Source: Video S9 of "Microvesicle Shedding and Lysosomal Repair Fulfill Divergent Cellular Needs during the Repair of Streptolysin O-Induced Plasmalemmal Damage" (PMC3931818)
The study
The authors expose cultured human cells (HEK 293 and SH-SY5Y neuroblastoma) to streptolysin O (SLO), a toxin that makes pores in the plasma membrane and lets calcium in, and ask how the cells respond to the damage and whether they survive.

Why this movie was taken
It is one of several close-up recordings of single SLO-treated cells. SH-SY5Y cells transiently expressing annexin A1-YFP (shown in yellow) were challenged with SLO in buffer containing 2.5 mM calcium at 25°C. Annexin A1 binds membrane phospholipids when calcium is raised, so its move from cytoplasm to plasma membrane reports a calcium rise in that part of the cell; the authors use permanent translocation as their read-out of lysis. Single-panel laser scanning confocal movie, 63x oil lens. The clip spans 415 s, roughly 6 s per distinct frame (many frames are repeats). No clock or scale bar is visible in the frames supplied; the time of SLO addition relative to the first frame is not stated.

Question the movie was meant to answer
Where and when does annexin A1 change location in an SLO-treated cell, and what happens to the cell body and its protrusions?

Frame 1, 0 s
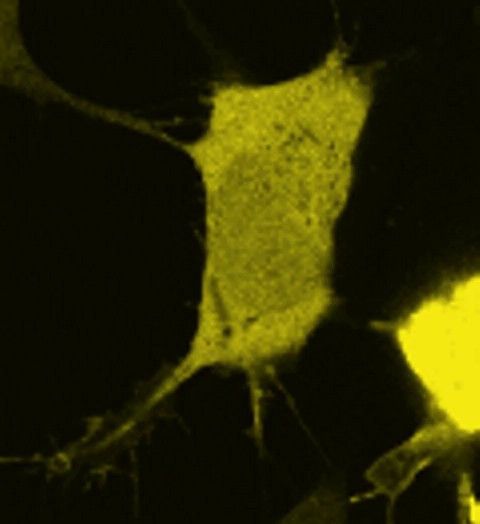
The cell at the centre is an SH-SY5Y neuroblastoma cell, with a broad soma holding the nucleus and thin neurite-like processes and filopodia reaching toward its neighbours. At rest, membrane pumps and exchangers keep cytosolic calcium near 100 nM against the 2.5 mM outside, and annexin A1 stays soluble. SLO binds membrane cholesterol and assembles into large pores. Calcium entering through them should drive annexin A1 onto phospholipids wherever it rises, so the reporter maps both breach and containment.

The soma looks intact and low in calcium: annexin A1-YFP fills its cytoplasm diffusely, is somewhat weaker over the nucleus, and is excluded from small spots and slits that are probably organelles, with no continuous bright rim. The very bright neighbour is probably a stronger expresser; its soma is saturated, so annexin location there cannot be read.

The processes may already differ. The neighbour's flattened protrusion has annexin concentrated along its edges around a dimmer interior, and the central cell's long process has bright edge lines and a small ring near its far end. That would fit local calcium entry with the soma still protected. Since the time of SLO addition is unknown, this could be early damage, but thin geometry or pre-existing structure could look similar.

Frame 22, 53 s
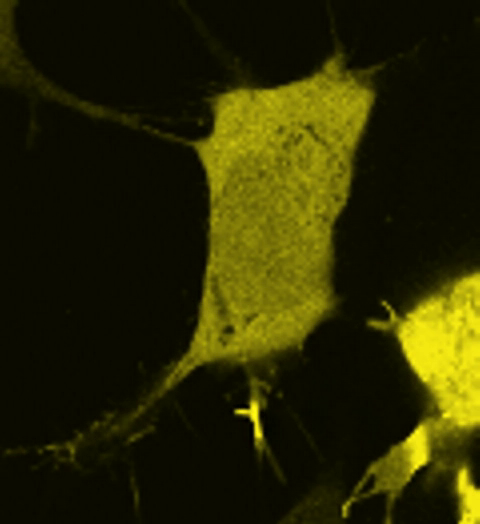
Calcium is probably now entering individual protrusions while both somata stay protected. In the short process below the central cell, annexin A1 brightens from about 36 s and is intense by 53 s, including a side spur, yet the adjoining soma remains diffuse with no rim. The process's root is faint, so a narrowed neck may be confining the calcium, although the process could also be leaving focus there.

The neighbour's protrusion gains annexin from about 31–36 s, most strongly near its base. Soluble annexin diffusing from the soma would be trapped on the first high-calcium membrane it meets, making the damaged protrusion a sink. That soma has dimmed below saturation and can now be read: diffuse, with organelles excluded. Supply to the protrusion may contribute to the dimming, but the central soma also fades slightly, so bleaching, focus or leakage through pores remain possible.

The central cell's long process keeps its small distal ring and has not brightened overall, so the ring is probably a pre-existing structure, which weakens my earlier suggestion of damage there. A thin filament from the central soma nearly reaches the neighbour, most clearly at 5 s when focus briefly shifts.

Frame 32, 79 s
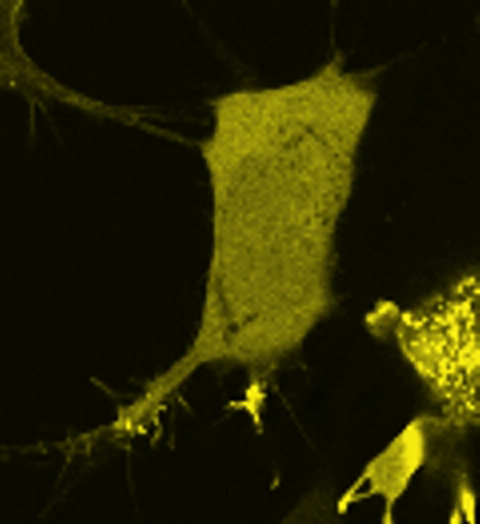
Calcium containment has now probably failed in the bright neighbour's soma. Its annexin A1 becomes mottled with a thin rim at 61 s and coarsely granular by 71–79 s, as expected if high calcium recruits it to internal membranes as well as the plasma membrane. The protrusion had brightened roughly 30 s earlier, though whether calcium spread from there or the soma was breached independently is unclear. Only persistence would indicate lysis. From 66 s, that cell's forked process swells into a bleb with annexin-rich caps, probably as water enters or membrane detaches from cortex.

A third cell, whose process ends on the central soma's upper corner, is hit at nearly the same time: its diffuse annexin gathers along its edge and becomes grainy from about 66 s. Two cells failing within about 10 s suggests shared toxin exposure, with the central soma more resistant.

The central soma remains diffuse, so its calcium is still low. Its short process shortens into a compact annexin-rich cluster, leaving a detached-looking bright remnant beyond, though a connection could be out of focus. Annexin patches also appear midway along the long process from 66 s, so I dismissed damage there too early: calcium is probably rising locally, without visible recruitment in the soma.

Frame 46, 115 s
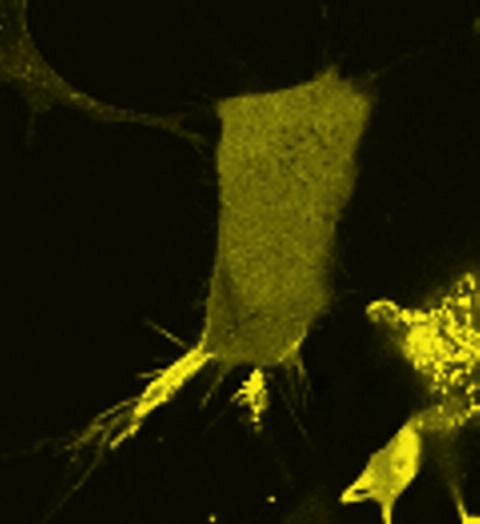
The central cell's long process is now flooded with calcium, and the soma's containment is probably starting to fail at its base. Annexin A1 recruitment spreads from the mid-process patches back toward the soma, filling the shaft by about 97 s and reaching the root by 102 s. It then seems to hold at that junction until 109 s, as expected if buffering and pumping in the larger soma, or annexin-mediated constriction, limit calcium spread.

By 115 s, annexin lines the soma's basal edge, including the corner away from the process, while the basal cytoplasm falls to about three quarters of the nuclear signal. That suggests soluble annexin is being captured on membrane there while the nuclear pool lags. Calcium may have crossed the root, or new pores may have opened basally. The upper soma is still diffuse; its gradual fading fits annexin drain, but bleaching could contribute. The soma's footprint has also shrunk by about a tenth since the start, an early sign of contraction.

The bright neighbour's soma stays granular and its small bleb opens into an annexin-lined arch, so calcium there has stayed high for over 40 s, increasingly consistent with lysis. The third cell's annexin is now in distinct puncta, pointing the same way.

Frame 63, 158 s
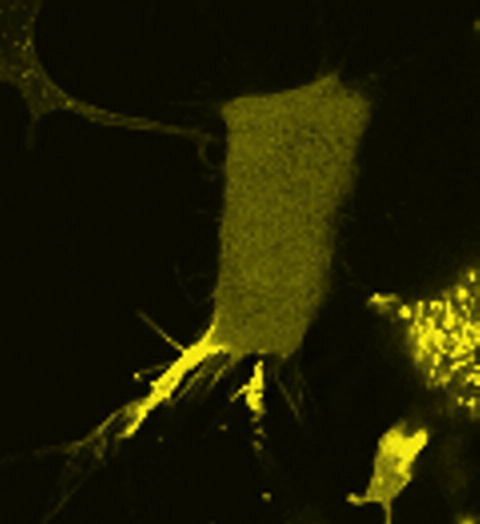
The central soma clears most calcium from its base while its processes remain sacrificed, but its control is not yet secure. Annexin A1 persists along the basal edge through 122–127 s, then largely leaves the far corner by about 132 s. The dim basal cytoplasm refills over the same period, erasing its contrast with the nuclear region. That reversal fits pumps and buffers lowering calcium so annexin comes off the membrane, with nuclear annexin perhaps helping to replenish the cytoplasm. So the containment failure I suspected was transient. At 153 s the basal cytoplasm beside the long process's root dims again for one scan and recovers by 158 s with no broad rim, probably a smaller pulse of calcium.

Annexin stays intense in the long process up to its root, so a steep calcium boundary probably persists there, maintained by constriction or an annexin-rich plug. The short process narrows and leaves beads beyond it, suggesting fragmentation or shedding.

The soma's flank withdraws, and the third cell's straight process loses its old corner contact between about 109 and 132 s, curling into a loop beside the flank. The neighbour's soma stays granular, now for about 80 s, strengthening the case for lysis. Its link to the annexin-rich protrusion fades and is lost from view by about 140 s, probably by retraction or severing, though focus may contribute; this separation came too late to protect that soma.

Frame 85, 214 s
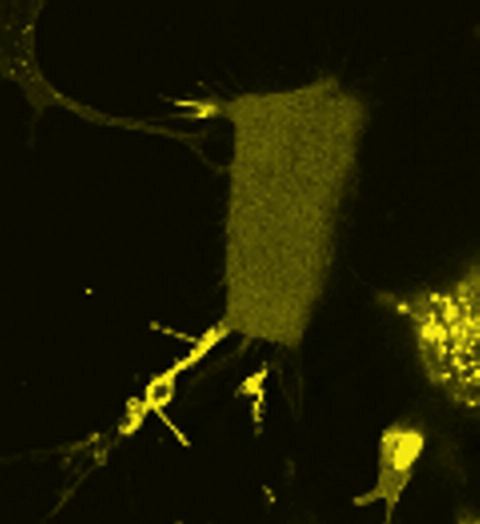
The central soma suffers a second, stronger basal calcium surge and clears it. In the 163–168 s scan, annexin A1 again lines the basal edge and lower flank while the basal cytoplasm dims sharply below the nuclear region. By 171 s that cytoplasm has refilled, and by 176 s most annexin has left the membrane. Cytoplasm far from the base also dips by about 15% and partly recovers over the next 30–40 s, which bleaching cannot do, so annexin was captured and then returned. Recovery in about 8–13 s suggests that calcium entry was rapidly plugged or isolated, letting pumps and buffers lower it.

The soma then contracts: its footprint shrinks by about a sixth between 171 and 214 s as the base draws away from fine retraction fibres. Retraction without lysis is known in neuroblastoma cells exposed to a related toxin, pneumolysin [PMC3210454]. The long process thins near its root, still annexin-rich, as its swelling opens into a hollow, annexin-lined bleb, and its side filopodium beads. The short process's thin link to the soma is lost by about 196–204 s, probably severed, though it may have left focus.

From about 201 s annexin gathers in protrusions at the opposite upper corner, intensely by 214 s. Because the soma between stays diffuse, this is probably a new local breach rather than calcium spreading from the base. The neighbour's granular annexin persists, further supporting lysis.

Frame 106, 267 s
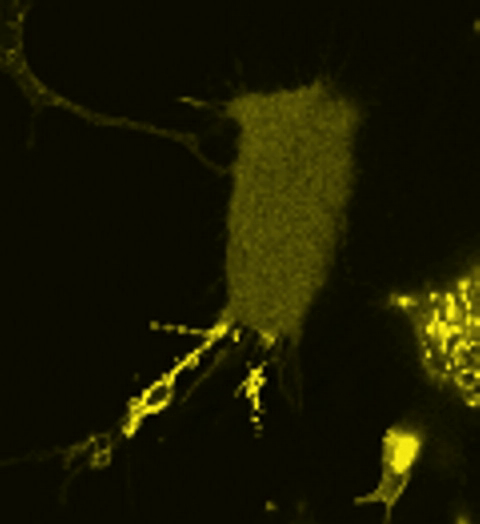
The central soma is holding low calcium while its damaged processes break up around it. Annexin A1 stays diffuse in the cell body for the whole interval, with no return of the broad basal rim, so the strong surge at 163–168 s was probably sealed off. The long process stays annexin-rich up to its root but its shaft thins to a cord, consistent with membrane collapse or constriction keeping high calcium out of the soma. The short process turns into a string of annexin-rich beads, probably vesiculation, and so does the filopodium beside the long process's root, now a row of separate spots. A spike beside the bleb, bright at 214–219 s, is gone by about 232 s, through collapse, detachment or movement out of focus.

New breaches remain local: annexin A1 collects at the soma's base beside the root from about 219–224 s, and in a second basal patch at 267 s. In the upper corner protrusions it stays bright until about 255 s; the part nearest the soma goes first, by 262 s, and a dim outer remnant is left at 267 s, through shedding, calcium recovery or loss of focus. The neighbour's soma remains granular for over 180 s, as expected after lysis.

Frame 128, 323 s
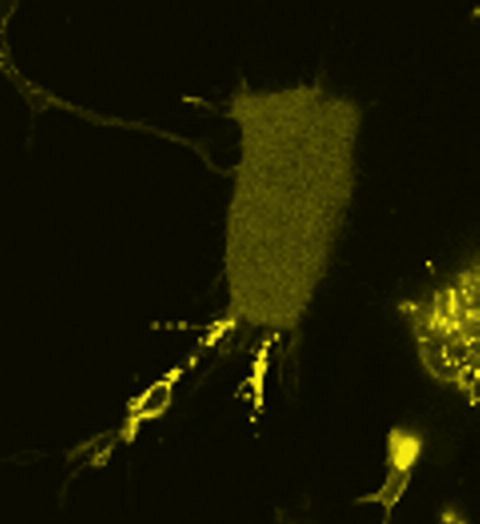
The central soma contains another breach at its base, apparently by giving up the damaged membrane. The second basal annexin A1 patch flares by about 275–278 s, then draws out from the soma between 285 and 295 s into a strand continuous with the short process's annexin-rich remnant. From 306 s a dark gap separates most of the strand from a slightly withdrawn basal edge. This suggests shedding or retraction away from the lesion, although a fine tether may remain. The strand's joining up with the remnant means my earlier claim that this process was severed by 204 s may have been premature.

The soma's annexin stays diffuse with no rim, so calcium did not visibly spread. Contraction has nearly stopped, leaving a footprint in this plane more than a third smaller than at the start. The long process's cord breaks into annexin-rich segments by 306–323 s, later than its already beaded side filopodium, as expected if collapsed membrane tubes are pinching apart, which would further isolate the soma.

The neighbour's annexin remains on granules and a clearer lower rim after about 250 s, strongly supporting lysis.

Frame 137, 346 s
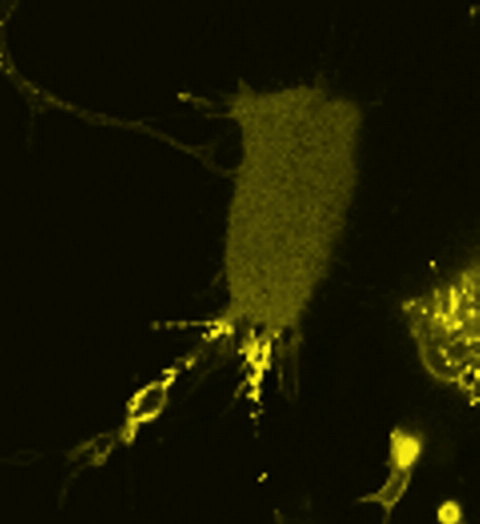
The central soma is breached again at its base, at or next to the lesion it had just isolated, and contains the calcium within about 10 s. Annexin A1 is unchanged through 331 s. By 336 s it floods the inner end of the strand and bridges the gap to the soma, spreading widest by 341 s as the adjacent cytoplasm dims, which fits local capture of soluble annexin. By 346 s the basal cytoplasm has refilled and most of the bridge is gone, leaving a broader, perforated annexin-rich mass outside a ragged basal edge.

Calcium probably fell on the soma side while more damaged membrane was left outside, either shed or vesiculated. The reflare weakens my earlier picture of a finished separation: membrane continuity or an unstable seal probably remained, though a new pore nearby is possible.

No broad rim forms on the soma, so this breach stayed local. The neighbour's granular annexin persists, as expected after lysis.

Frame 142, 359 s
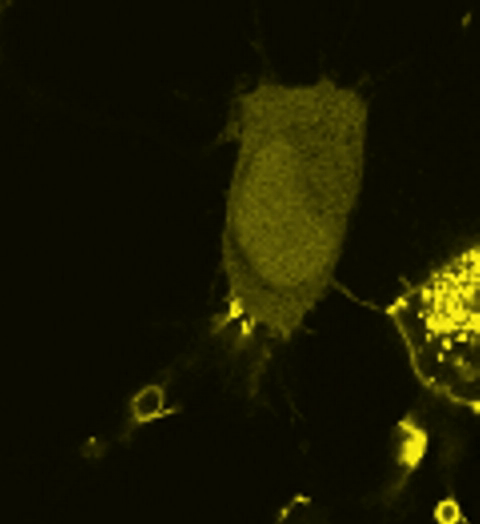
The central soma keeps calcium low at a higher level too: the focal plane has risen, bringing the nucleus into clearer view, and annexin A1 is diffuse around it with no continuous rim. The nuclear pool is now brighter than the cytoplasm, the reverse of the start, probably because repeated capture on damaged membrane drained cytoplasmic annexin faster than nuclear annexin could leave. Focus exaggerates the contrast but probably does not create it: before the focus moved, the nuclear-to-cytoplasmic ratio had already climbed from about 0.9 to 1.26 just after the 163–168 s surge, fallen back to about 1.1, and risen again with the last breach.

Two annexin-rich foci remain against the basal edge, probably lesions or membrane plugs at the process roots. The long process's bleb is still a hollow ring, so it is a raised balloon, but the vanished filaments cannot be called shed.

The neighbour's annexin lines its plasma membrane and coarse internal structures around a dark cytoplasm, as expected after lysis. A thin bridge to the central soma now comes clearly into focus. It is probably not new, because a fine filament was faintly visible across this gap in earlier scans. The central soma shows no recruitment where it attaches, so no calcium spread is evident there.

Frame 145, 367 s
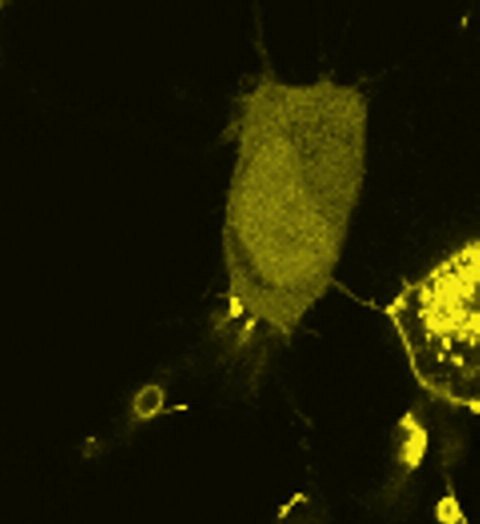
The central soma is still holding calcium low, with no new breach in this interval. Annexin A1 remains diffuse through the cytoplasm and nucleus, with no rim even along the damaged base. The two basal lesions stay confined: one is a compact annexin-rich plug against the edge, while the other is now a more distinct short strand pointing outward, probably damaged membrane being drawn away from the soma, though a slight focal shift could reshape it.

The bridge to the lysed neighbour persists without strong annexin recruitment along it or at its attachment to the soma. It may therefore be sealed or too narrow to pass much calcium, or merely an adhesive contact without shared cytoplasm.

The cytoplasm, the nucleus, the bridge and the neighbour's rim all brighten by nearly the same factor, about 1.4, with the nuclear-to-cytoplasmic ratio almost unchanged. Neither calcium nor annexin movement would do that, so it probably reflects imaging sensitivity, perhaps with some focus, and brightness on either side cannot be compared directly. The neighbour's unchanged membrane-bound pattern still fits lysis.

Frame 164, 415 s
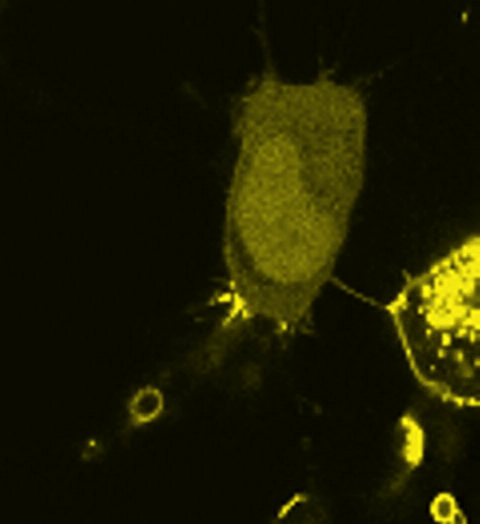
The central soma ends the recording still holding calcium low, although its base keeps being damaged. Its basal edge draws back slightly by about 390 s while its overall outline holds. The outward strand by the second lesion shrinks to a small spot by 384 s and is gone from view by 390 s, which fits shedding, collapse or loss of focus. Meanwhile annexin A1 gathers in short spikes radiating from the plug at the basal corner, one lengthening from about 377 s and others from about 397 s, and in a small spot at the basal tip by 415 s. These are probably filopodia or retraction fibres with local calcium entry, or damaged membrane being pulled into tubes.

Cytoplasmic annexin is now slightly fainter relative to the nucleus, perhaps through further capture at these lesions, though focus could contribute. No broad rim forms, and the bridge to the neighbour still shows no strong recruitment.

The neighbour's annexin has stayed membrane-bound for over 340 s, meeting the permanent-translocation criterion for lysis within this clip. The central soma's survival beyond it is unknown.

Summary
SLO pores admit calcium, which drives soluble annexin A1 onto nearby membrane. A cell survives if it confines that rise to membrane it can spare while pumps keep its soma low. Here, annexin first gathered in thin processes: the central cell's short process by 36–53 s, and its long process from 66 s, filling to the root by 102 s. The soma's base was breached at about 115 s, briefly and weakly at 153 s, and strongly at 163–168 s, yet annexin left most of the membrane within about 17 s of the first breach and 8–13 s of the strong one. New lesions at the upper corner (from 201 s) and base (219–295 s and 336–346 s) stayed local, while the processes thinned, beaded, ballooned and fragmented. The soma meanwhile contracted, losing more than a third of its footprint by 323 s and drawing back from its damaged base. At 415 s it still had diffuse annexin, with bright plugs only at its base. The brighter neighbour failed: its protrusion loaded by 31–36 s, but its soma turned granular at 61–79 s and stayed so, as expected after lysis. A third cell at the edge became granular at nearly the same time. Narrowing, plugging, contraction and shedding probably provided the isolation, but calcium and membrane continuity were not measured.

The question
The movie answers this clearly for location and order, but only partly for mechanism and survival. In the central cell, annexin moves to membrane lastingly in the processes and only briefly along the soma's base. The frame at 115 s shows loaded processes, basal recruitment and a diffuse upper soma; those at 267 and 346 s show processes breaking into beads and segments beside a low-calcium soma. At 415 s the soma remains unlysed, whereas the neighbour's annexin still lines its membrane and internal structures. The focal rise between 346 and 359 s means filaments missing afterwards cannot be called shed. Timing relative to SLO addition, and survival beyond 415 s, remain unknown.

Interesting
1. Nuclear annexin A1 starts weaker than cytoplasmic but ends brighter (ratio about 0.9 at 0 s, above 1.4 at 415 s). Lesions may drain the cytoplasmic pool faster than the nucleus can release its own, or calcium may promote nuclear entry. The ratio rose around the 163–168 s surge and relaxed afterwards with no obvious focus change, and another of the study's SH-SY5Y recordings shows cytoplasm emptying onto membrane while the nucleus stays filled. Confidence is moderate in the reversal but low in its final size, because focus changed; z-stacks with photobleaching of each compartment would test it.

2. The central soma is breached repeatedly at its base yet clears annexin within about 8–17 s. Damaged process roots may be unstable seals that reopen, or new pores may insert there. The transients are clear but their cause is not. Fast calcium imaging with a membrane-impermeant dye, after washing out unbound SLO, could separate reopening from new attack.

3. A thin bridge joins the soma to its lysed neighbour, clear from 354–359 s once focus rises, with a fine filament already faintly visible in that gap at 5 s and 153–232 s. There is no annexin recruitment where it attaches. It could be sealed, too narrow to pass much calcium, or merely adhesive. I am confident of the absent recruitment, not of continuity; photobleaching, dye transfer or correlative electron microscopy would show whether cytoplasm is shared.

